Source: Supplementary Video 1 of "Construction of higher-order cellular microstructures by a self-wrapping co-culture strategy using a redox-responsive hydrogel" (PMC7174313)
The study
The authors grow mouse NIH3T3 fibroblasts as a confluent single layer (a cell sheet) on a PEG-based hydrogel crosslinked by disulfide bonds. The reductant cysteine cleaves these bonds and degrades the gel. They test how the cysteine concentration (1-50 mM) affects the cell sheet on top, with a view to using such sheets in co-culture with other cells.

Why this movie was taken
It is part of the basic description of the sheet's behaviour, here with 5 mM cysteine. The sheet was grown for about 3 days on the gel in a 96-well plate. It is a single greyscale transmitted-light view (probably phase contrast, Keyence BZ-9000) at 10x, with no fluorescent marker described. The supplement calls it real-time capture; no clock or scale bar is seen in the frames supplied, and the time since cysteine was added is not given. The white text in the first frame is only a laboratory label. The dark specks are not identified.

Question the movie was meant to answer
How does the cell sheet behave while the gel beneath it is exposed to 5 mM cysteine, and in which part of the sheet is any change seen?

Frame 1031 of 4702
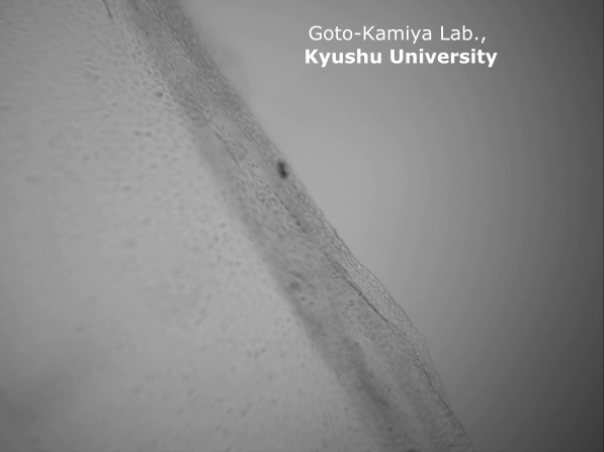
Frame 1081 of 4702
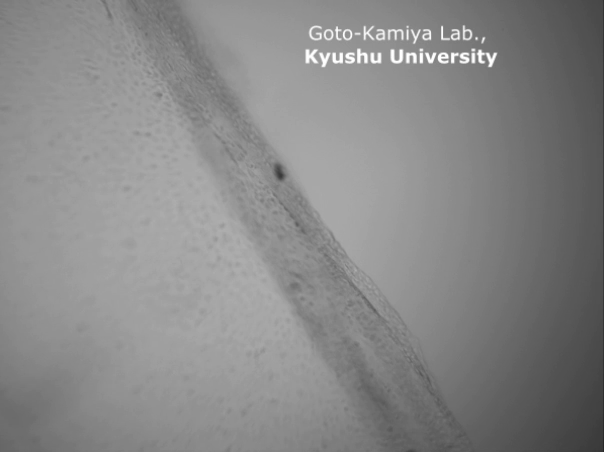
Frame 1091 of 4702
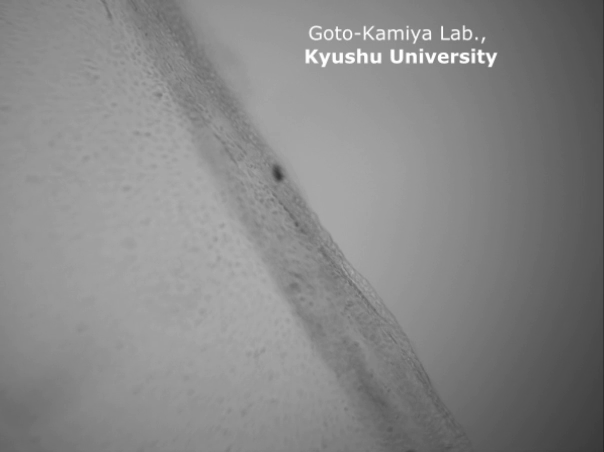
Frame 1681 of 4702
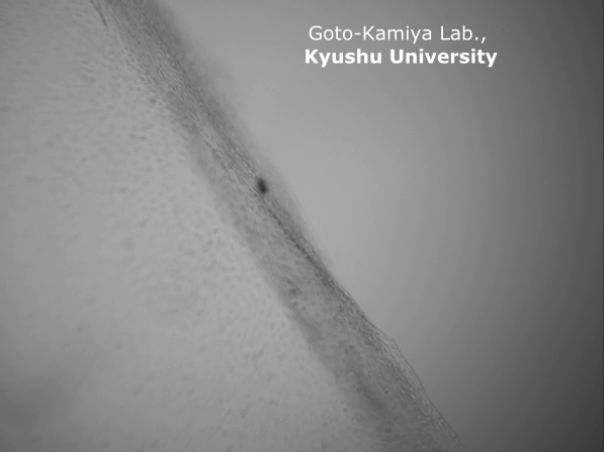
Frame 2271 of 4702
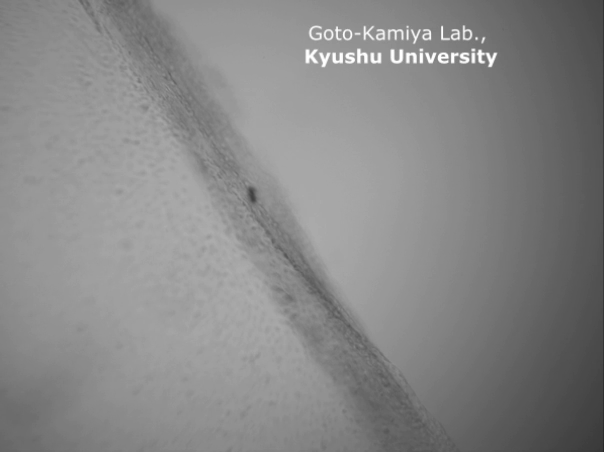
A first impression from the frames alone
The crease crosses the band obliquely and closes on the inner border from the upper end downward, like a zipper. Seen: in the lower part of the margin the crease lies near the outer border at 1031 to 1091. By about 2669 a dark line runs obliquely, close to the inner border at the upper end and toward the outer border farther down. By 3691 to 4671 it has closed on the inner border past the speck, and at the upper end creases lie ahead of the dense band with a paler strip of cells behind. Inference: these may be stages of one process, in which overlapped tissue is drawn out progressively along the rim, so late events at the upper end predict later ones below. The notes treat the creases and the pale strip mostly as separate events.

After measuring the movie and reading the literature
Slanted crease drifts under a slower folded rim
In one fibroblast sheet coming off a dissolving gel, a slanted crease moves inward with the cells around it while the outer part of the fold above moves more slowly, so the crease reaches the fold's inner border near the dark speck first and farther down later; the creases at the upper end are separate lines, so this is not one closing zipper.

What cannot be settled comes first. There is one sheet at 5 mM, no height data, no image of adhesion and no matched repeat. That two layers slide, and that gel release sets the timing, are inferences.

When the gel under a fibroblast sheet dissolves, the sheet contracts and its edge folds. The first reader saw a dark crease cross the folded rim obliquely and close on its inner border from the top down like a zipper, and proposed that late events above foretell those below.

The oblique crease and its ordered passage are real below the speck: 5 of 5 neighbouring stations are passed in order, at frames 3153 to 4553. Closure is partial. By the end the crease had reached the inner border at 2 of the 5 stations. Above the speck it could not be tracked.

The single-crease idea fails. The dark line at the upper inner border lies parallel to the long crease, fades before reaching it and is not seen to join it; another crease then appears ahead of it. That was the first reader's own refuting condition. Fresh creases also appear in 2 of 2 movies at 20 mM, where oblique closing was seen in 0 of 2.

What moves? Cells just inward of the crease travel with it in 30 of 35 station-times. After frame 2700 the outer part of the fold moves at under 0.6 of the crease's speed in 17 of 18. The fold is slower, not still. A tilted line moving past a slower, nearly parallel border must meet it first at one end. From frame 3105 constant-speed motion fits all five passages within 41 frames. Started earlier it misses by 95-340 frames at every station and predicts too short a lag. The crease was still tilting before 3105, so geometry is a large part of the zipper look but not all of it.

Something does progress along the lower rim. The single layer inside it speeds up in order over the five stations from s=220 to 380, at both depths tested; over the upper stations there is no top-down order, if anything the reverse. Later release below is a reasonable cause, untested. No leading crease had formed there when the movie ended, so the prediction stays open.

The paper reports one-sided detachment at 1-5 mM, shows creased folded edges and proposes actin contraction. Fig. S1B could not be opened. Edge-first peeling and rolling of NIH-3T3 sheets are known (PMC13274700). What remains is a modest measurement of unequal speeds within one folding rim.

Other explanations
(1) One continuous crease closing as a zipper from the upper end: about 0.1. For: ordered passage at 5 of 5 lower stations; tilt increase before 3105 not explained by translation. Against: upper creases separate; 3 of 5 lower stations unclosed; no top-down order in sheet speed over s=20-220. 
(2) Later stages spreading down the lower rim only (true differential progression, not one crease): about 0.35 as an important contributor, not exclusive of the main account. For: sheet speed-up order over s=220-380; increased tilt; failed extrapolation from before 3105. Against: no leading crease seen below about s=90 by the end. The claim that late events above predict those below cannot be tested in one recording that ends first. 
(3) Focus or flattening change: about 0.1 as main cause, larger for the fold's steps and for visibility of late upper creases. For: upper-left sharpness doubles, mostly after 3457. Against: the crease is trackable from about 1100 with cells moving alongside it. 
(4) Stage drift or editing: about 0.02. Against: different speeds within one frame. The bare-gel zero-motion control failed for lack of texture.

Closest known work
Nearest opened: PMC13274700 (passages). Same: NIH-3T3 sheets peel from the edges inward, contract, and about 10% roll or fold, with edges rolling randomly. Differs: PDMS, blade-started release; the passages read do not track creases or fold layers. Left as new: only the measured speed difference between crease and outer fold, and the late speed-up of the lower rim, in one sheet. 
PMC7174313 (source, opened): one-sided folding at 5 mM, creases in a still, actin contraction proposed; no kinematics found. 
PMC6398478 (opened, passages): contraction drives detachment of MDCK monolayers in tubes at a constant rate; no free folded rim or creases in passages read. 
PMC3521028 (opened, passages): cell traction folds plates; plates can drag and overlap when detached early; different system. 
PMC4870626 (opened, passages): oil-assisted sheet release, no crease dynamics in passages read. 
PMC3248374: title and abstract opening only.

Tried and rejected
Crease tracking at s=80-160: tracker jumped, not used; it also slipped briefly at s=320 near 2900. Half-level border finder jumped at s=200-240, so gaps use a fixed level of d=-22. My earlier statements are corrected: the outer fold is slower, not stationary (5-13 px/1000 frames; border finder alone gave 0.5-1.3 for the inner border at s=280-360), its outer border still moved 15-21 px inward at s=360-400 after 2657, and constant-speed geometry fails when started before 3105. Bare-gel control: correlation only 0.47-0.70, unusable. Near 2900-3300 at s=280-360 the d=26 window lies close to the crease and moved nearly as fast; those were excluded from the 18 by the 14 px rule. All rates are per frame: Video 1 has no clock or scale.

